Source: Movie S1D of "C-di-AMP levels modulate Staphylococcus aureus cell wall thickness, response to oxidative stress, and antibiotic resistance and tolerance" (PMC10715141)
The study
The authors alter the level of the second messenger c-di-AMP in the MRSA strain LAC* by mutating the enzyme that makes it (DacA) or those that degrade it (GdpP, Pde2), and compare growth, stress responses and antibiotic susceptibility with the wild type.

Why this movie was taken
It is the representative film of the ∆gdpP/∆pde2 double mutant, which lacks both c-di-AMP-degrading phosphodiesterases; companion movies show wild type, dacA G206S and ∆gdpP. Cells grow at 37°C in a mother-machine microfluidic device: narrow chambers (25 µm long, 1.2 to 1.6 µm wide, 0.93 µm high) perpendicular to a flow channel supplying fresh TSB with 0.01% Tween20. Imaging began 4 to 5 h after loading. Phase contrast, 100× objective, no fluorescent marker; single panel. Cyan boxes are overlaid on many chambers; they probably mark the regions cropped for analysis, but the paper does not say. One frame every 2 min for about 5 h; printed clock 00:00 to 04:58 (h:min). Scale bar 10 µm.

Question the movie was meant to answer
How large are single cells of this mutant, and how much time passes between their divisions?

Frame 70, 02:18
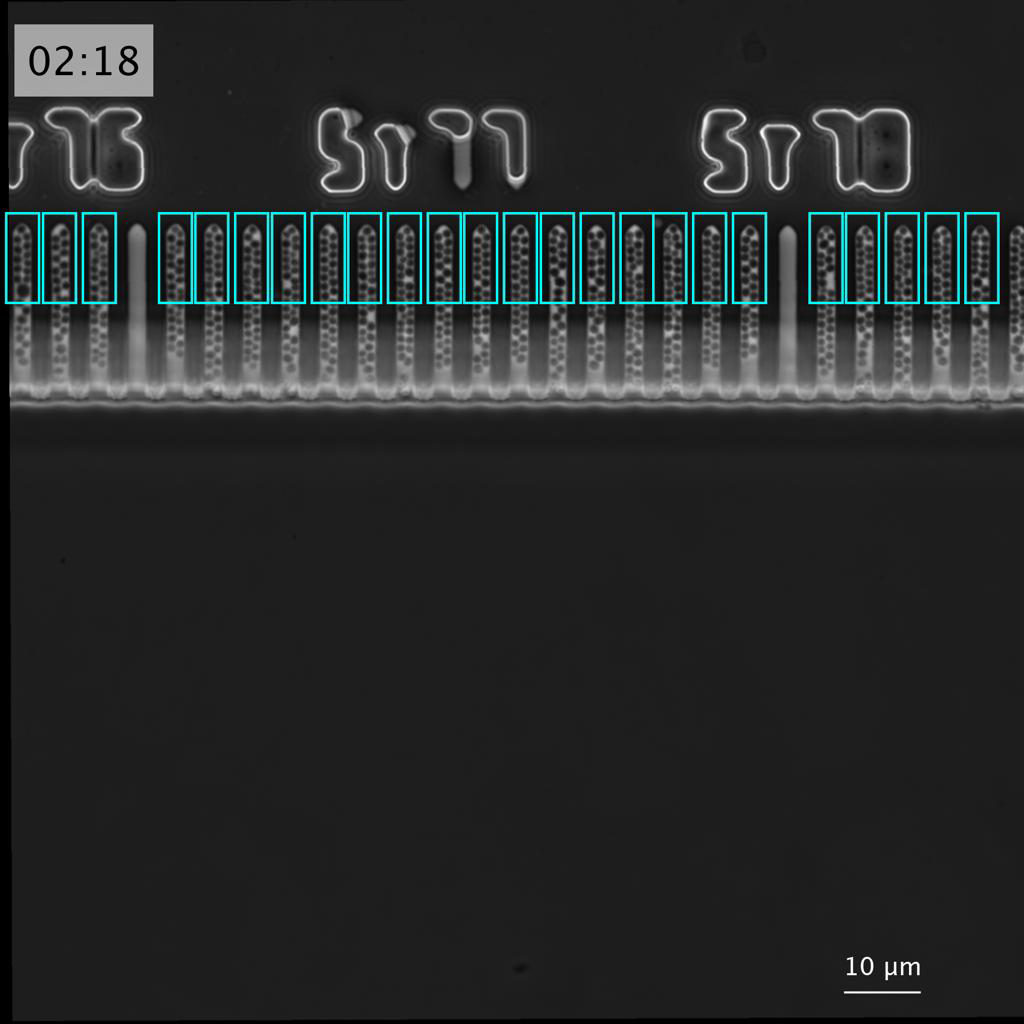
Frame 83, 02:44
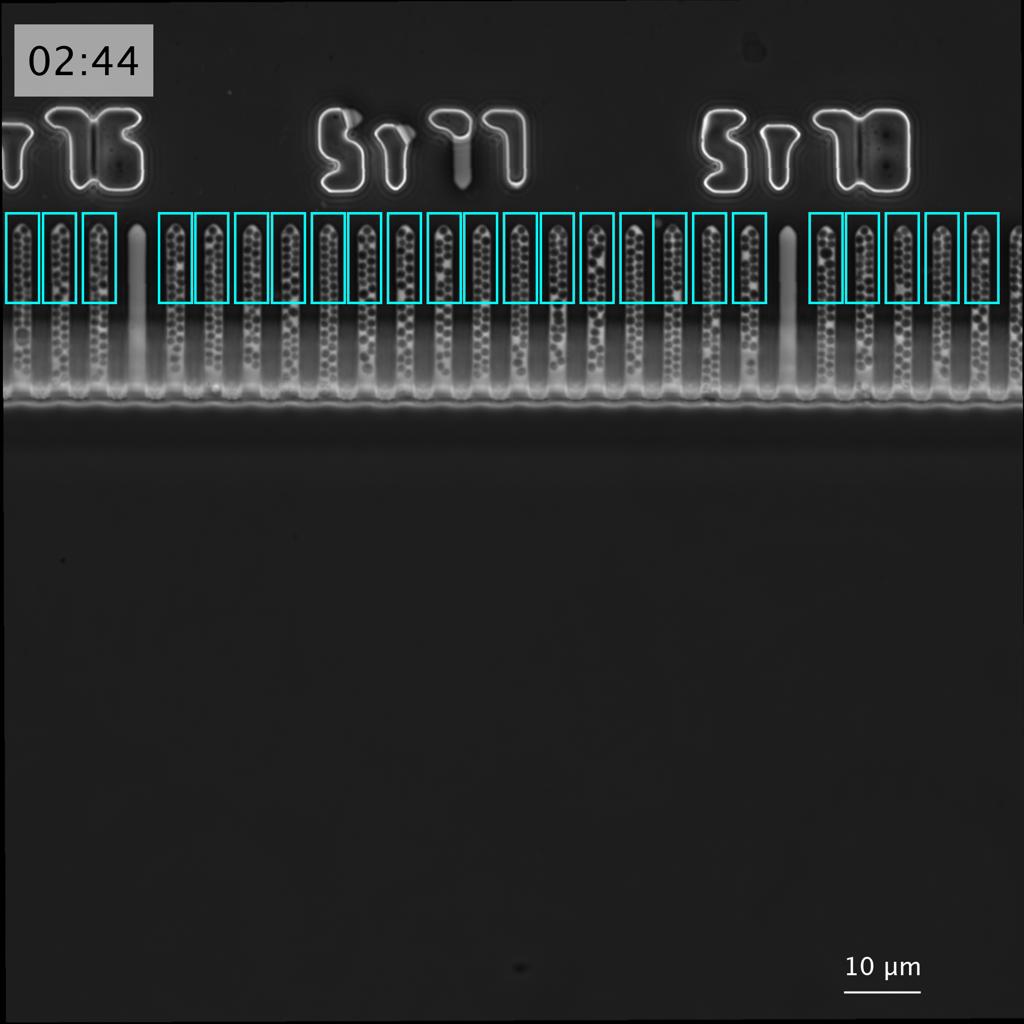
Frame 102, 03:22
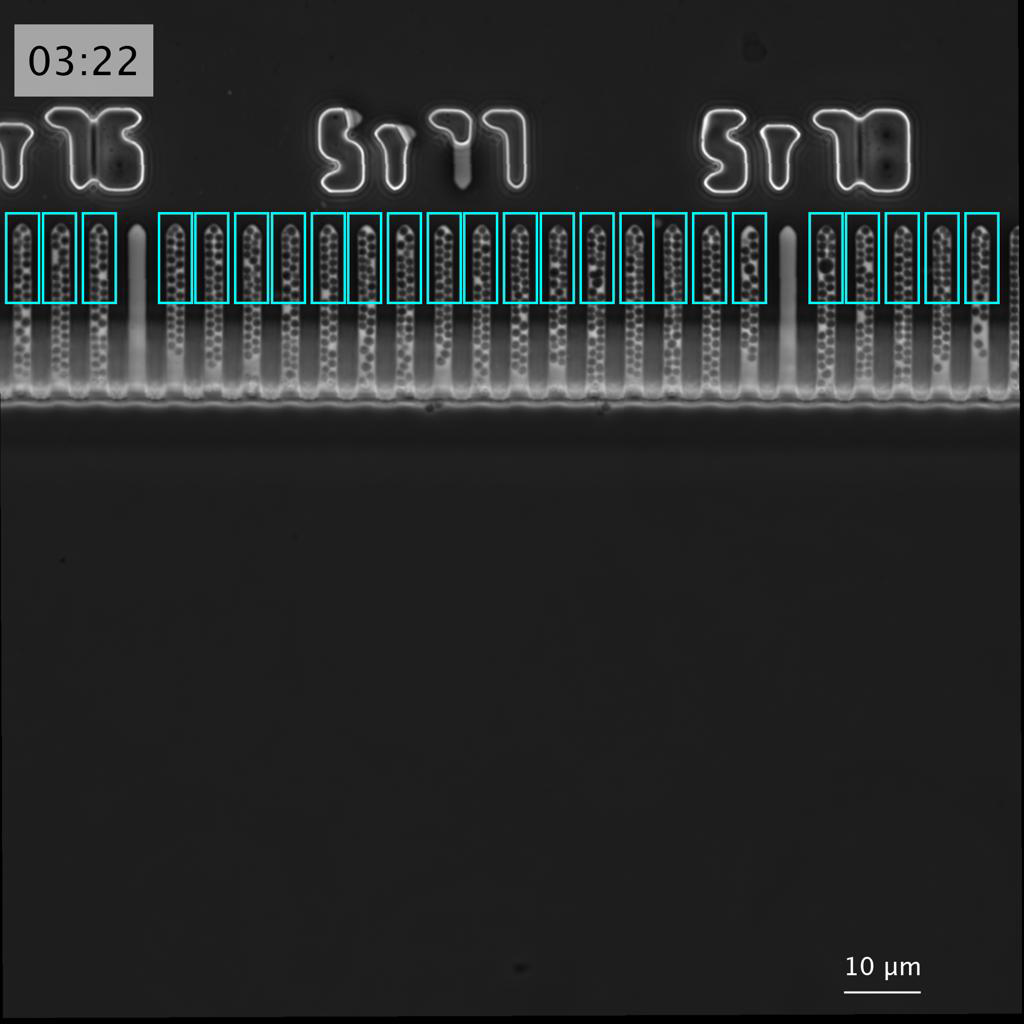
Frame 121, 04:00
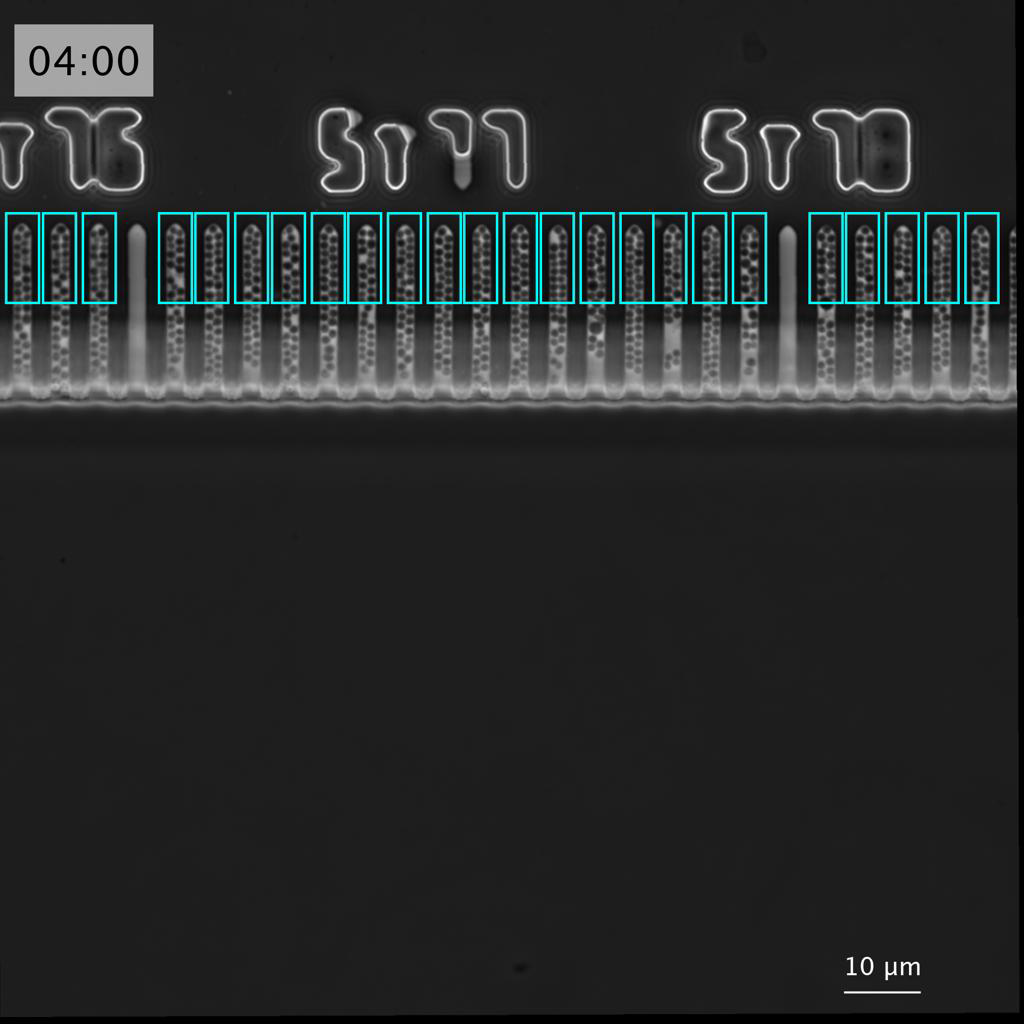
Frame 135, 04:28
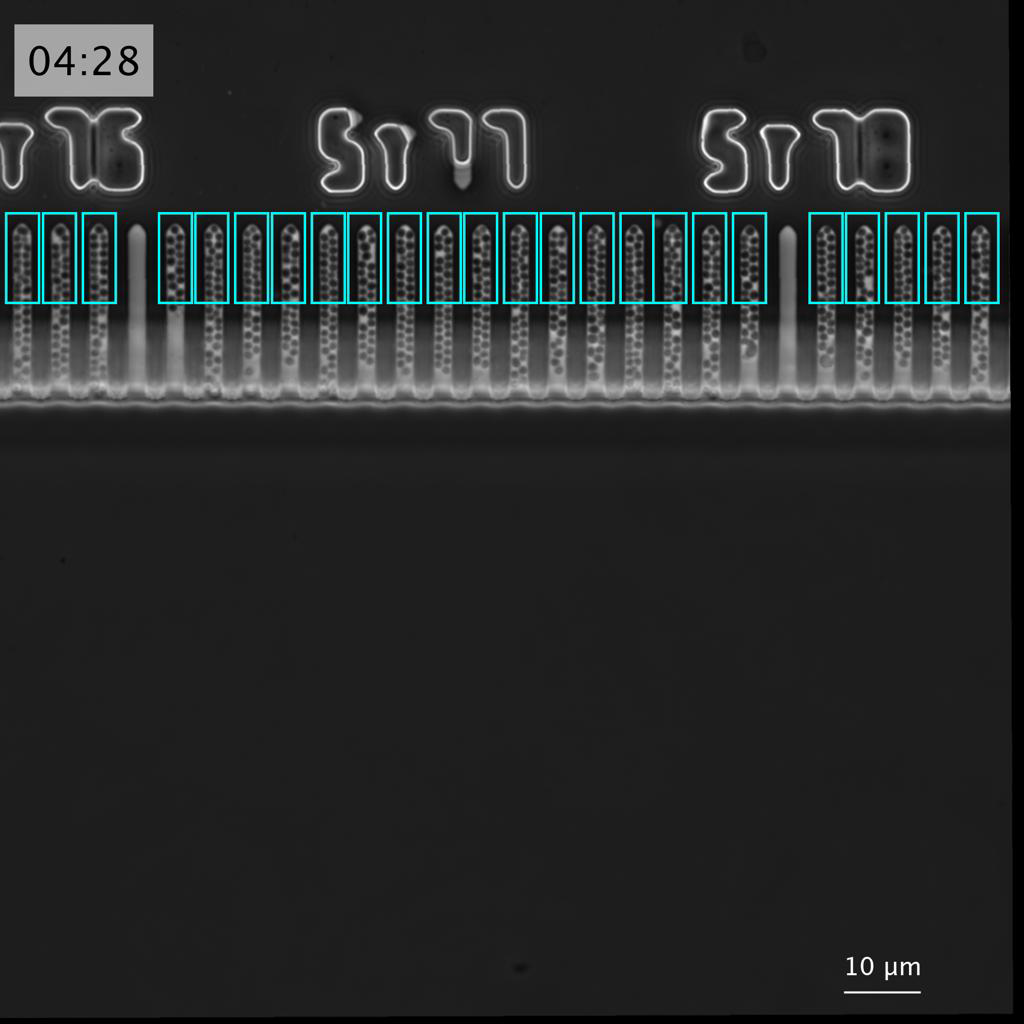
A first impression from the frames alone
A giant keeps growing through about two missed divisions, splits off a small daughter, then loses phase density within one 2-min step. The coccus swells from about 02:20 to almost 2 µm and looks single for about 70 min, roughly twice the 33-min pulse interval of its neighbours. It sheds a small pale body at 03:28-03:30. The large remainder stays dark until 04:16 and is a pale, rough ghost by 04:18, while adjacent small cocci stay dark and keep pushing outward. Growth therefore continued while division stalled. Sudden loss of density is best read as lysis (inference). Septum misplacement or a weak wall in the oversized cell is a guess. The same fate has not been counted across strains.

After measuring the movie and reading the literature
One giant staph cell skips divisions, then collapses
One Staphylococcus aureus cell grew for about 94 minutes without visibly splitting, probably shed a small daughter, stopped enlarging and about 48 minutes later turned into a pale ghost; a wild-type giant also turned into a ghost, so the mutation is not needed for that ending.

What could not be tested comes first. There is no septum, DNA or membrane marker, and deaths per giant were not counted in every strain. The full sequence is one cell.

That cell is real, with corrected timing. In the first chamber right of the empty one it can be followed back to an ordinary-looking division at 01:54-01:56, when its diameter falls from 1.24 to 1.05 µm. It stays a single dark disc until 03:28, about 94 minutes, or 2.7 times the strain's published mean generation time of 34.5 min. Projected area triples exponentially, doubling every 47 min (R2 0.99). It kept growing while no division was visible.

At 03:28-03:30 diameter steps from 1.88 to 1.72 µm as a pale body appears against it; two thresholds agree on the loss. A daughter is likeliest, but the column shifts in that frame and a septum in the image plane would be hidden. The remainder then hardly enlarges (1.70-1.75 µm, frames 106-117), so growth had stopped well before the end.

Depth-normalised darkness drifts from 1.18 to 0.94 over 14 min, then drops to 0.71 between 04:16 and 04:18, while neighbours stay at 0.83-0.96. The slow drift speaks against a wholly sudden loss; leakage before rupture is possible. Three giants that reached the exit elsewhere stayed near 1, so optics do not explain the step. Lysis is inferred.

Large size does not doom a cell. Of four giants followed in this movie, one ghosted by measurement, one collapsed by eye although my darkness measure missed it, and two left dark. In wild type, of five chambers with giants, one giant ghosted (1.00 to 0.62 in one frame), three stayed intact and one was unresolved. High c-di-AMP is therefore not required for the ghosting of a giant. Size tails relative to the median are alike in double mutant, wild type and ∆gdpP (1.61, 1.60, 1.62; from a check, one movie each). A difference in death rate remains open.

The paper plots the upper tails of volume and generation time without discussing them. Its filter keeps only cells seen to be born and to divide. A 1.9-µm disc in a 0.93-µm-high chamber must be flattened or bulge the device, so its true volume is unknown.

The nearest known result is swelling to occasional lysis under DNA damage through SosA. Division arrest with lysis on GpsB depletion and a proposed maximum diameter for a working divisome are also known. What remains is one tidy, unstressed example, of modest interest.

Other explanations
(a) Division plane parallel to the image, daughters overlapping and one slipping out at frame 106: late rather than absent septation. For: phase contrast does not show septa reliably. Against: circular outline and growth to 3.1x area. About 25%, not excluded.
(b) Pale body is a neighbour that moved. For: the whole column shifts in that frame and other cells look pale. Against: simultaneous 16-20% area loss with two thresholds. About 25%.
(c) Confinement: a 1.9-µm disc exceeds the stated 0.93-µm chamber height, so it is flattened or the device bulges. PMC13170230 reports slowed or blocked division only below about 600 nm width. Contributory, about 25%, untested.
(d) SOS/SosA division block after spontaneous DNA damage: known to give swelling and occasional lysis; no marker. 15-20%.
(e) Optical fading or focus: rejected for the one-frame step by neighbours and 3 dark exit-bound giants; may explain part of the earlier slow fading. Under 10%.
(f) Slow leakage before rupture, instead of sudden lysis: the fading over frames 122-129 fits it; about 25%.
(g) Defect specific to high c-di-AMP: counted evidence does not support it; rates per generation untested. About 10%.

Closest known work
Nearest: PMC6851548 (opened, passages). Time-lapse of S. aureus under mitomycin C: wild-type cells swell, 'occasionally growing so large that lysis occurred', through SosA-dependent division arrest. Same swelling then lysis; differs in needing DNA damage. Left as new: only one unstressed example with a shed body and a growth stall before collapse.
PMC3215724 (opened, passages): division inhibition gives cells up to twice normal diameter; proposes a maximum diameter for a working divisome; many ezrA cells exceed 1.75 µm. Mutant, no lysis sequence in passages read.
PMC6168285 (opened, passages): GpsB depletion arrests division and causes lysis; overproduction enlarges cells.
PMC6760813 (opened, passages): spontaneous lysis of clpX cells in phase time-lapse from premature splitting; not giants.
PMC13532199 (opened, passages): ∆gdpP deficient in division initiation, static imaging; no giant lysis in passages read.
PMC3164647 (opened, passages): gdpP cells smaller; LTA loss gives enlarged cells, misplaced septa, lysis.
PMC13170230 (opened, passages): confinement under 600 nm slows or blocks division.
No paper on unstressed giants lysing in an S. aureus mother machine turned up in 6 searches.

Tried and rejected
Tests the claim needs but that could not be run: septum, DNA, membrane or PI marker (phase contrast only); ghosting per giant and per generation in all four strains, because automatic tracks fragmented where large cells touched and not every giant's end was viewed; growth and shedding of the WT ghosting giant were not measured. 
Rejected measurements: opening-based area merged the giant with walls and neighbours (up to 2.5-2.7 µm), replaced by inscribed circle. 
Results against the reading: disc-mean darkness at main x=750 did not show collapse (0.92-1.05, returning to 1.05 at frame 137), probably because it locked onto the remnant, so that event is by eye only; WT x=485 faded gradually (0.97 to 0.77) without a step and was not counted; the main giant was already fading before its step; diameters wobble near the exit (1.54, 1.68, 1.50 at frames 125, 126, 129). WT x=752 values after frame 145 (0.83-0.90) drift onto neighbours.

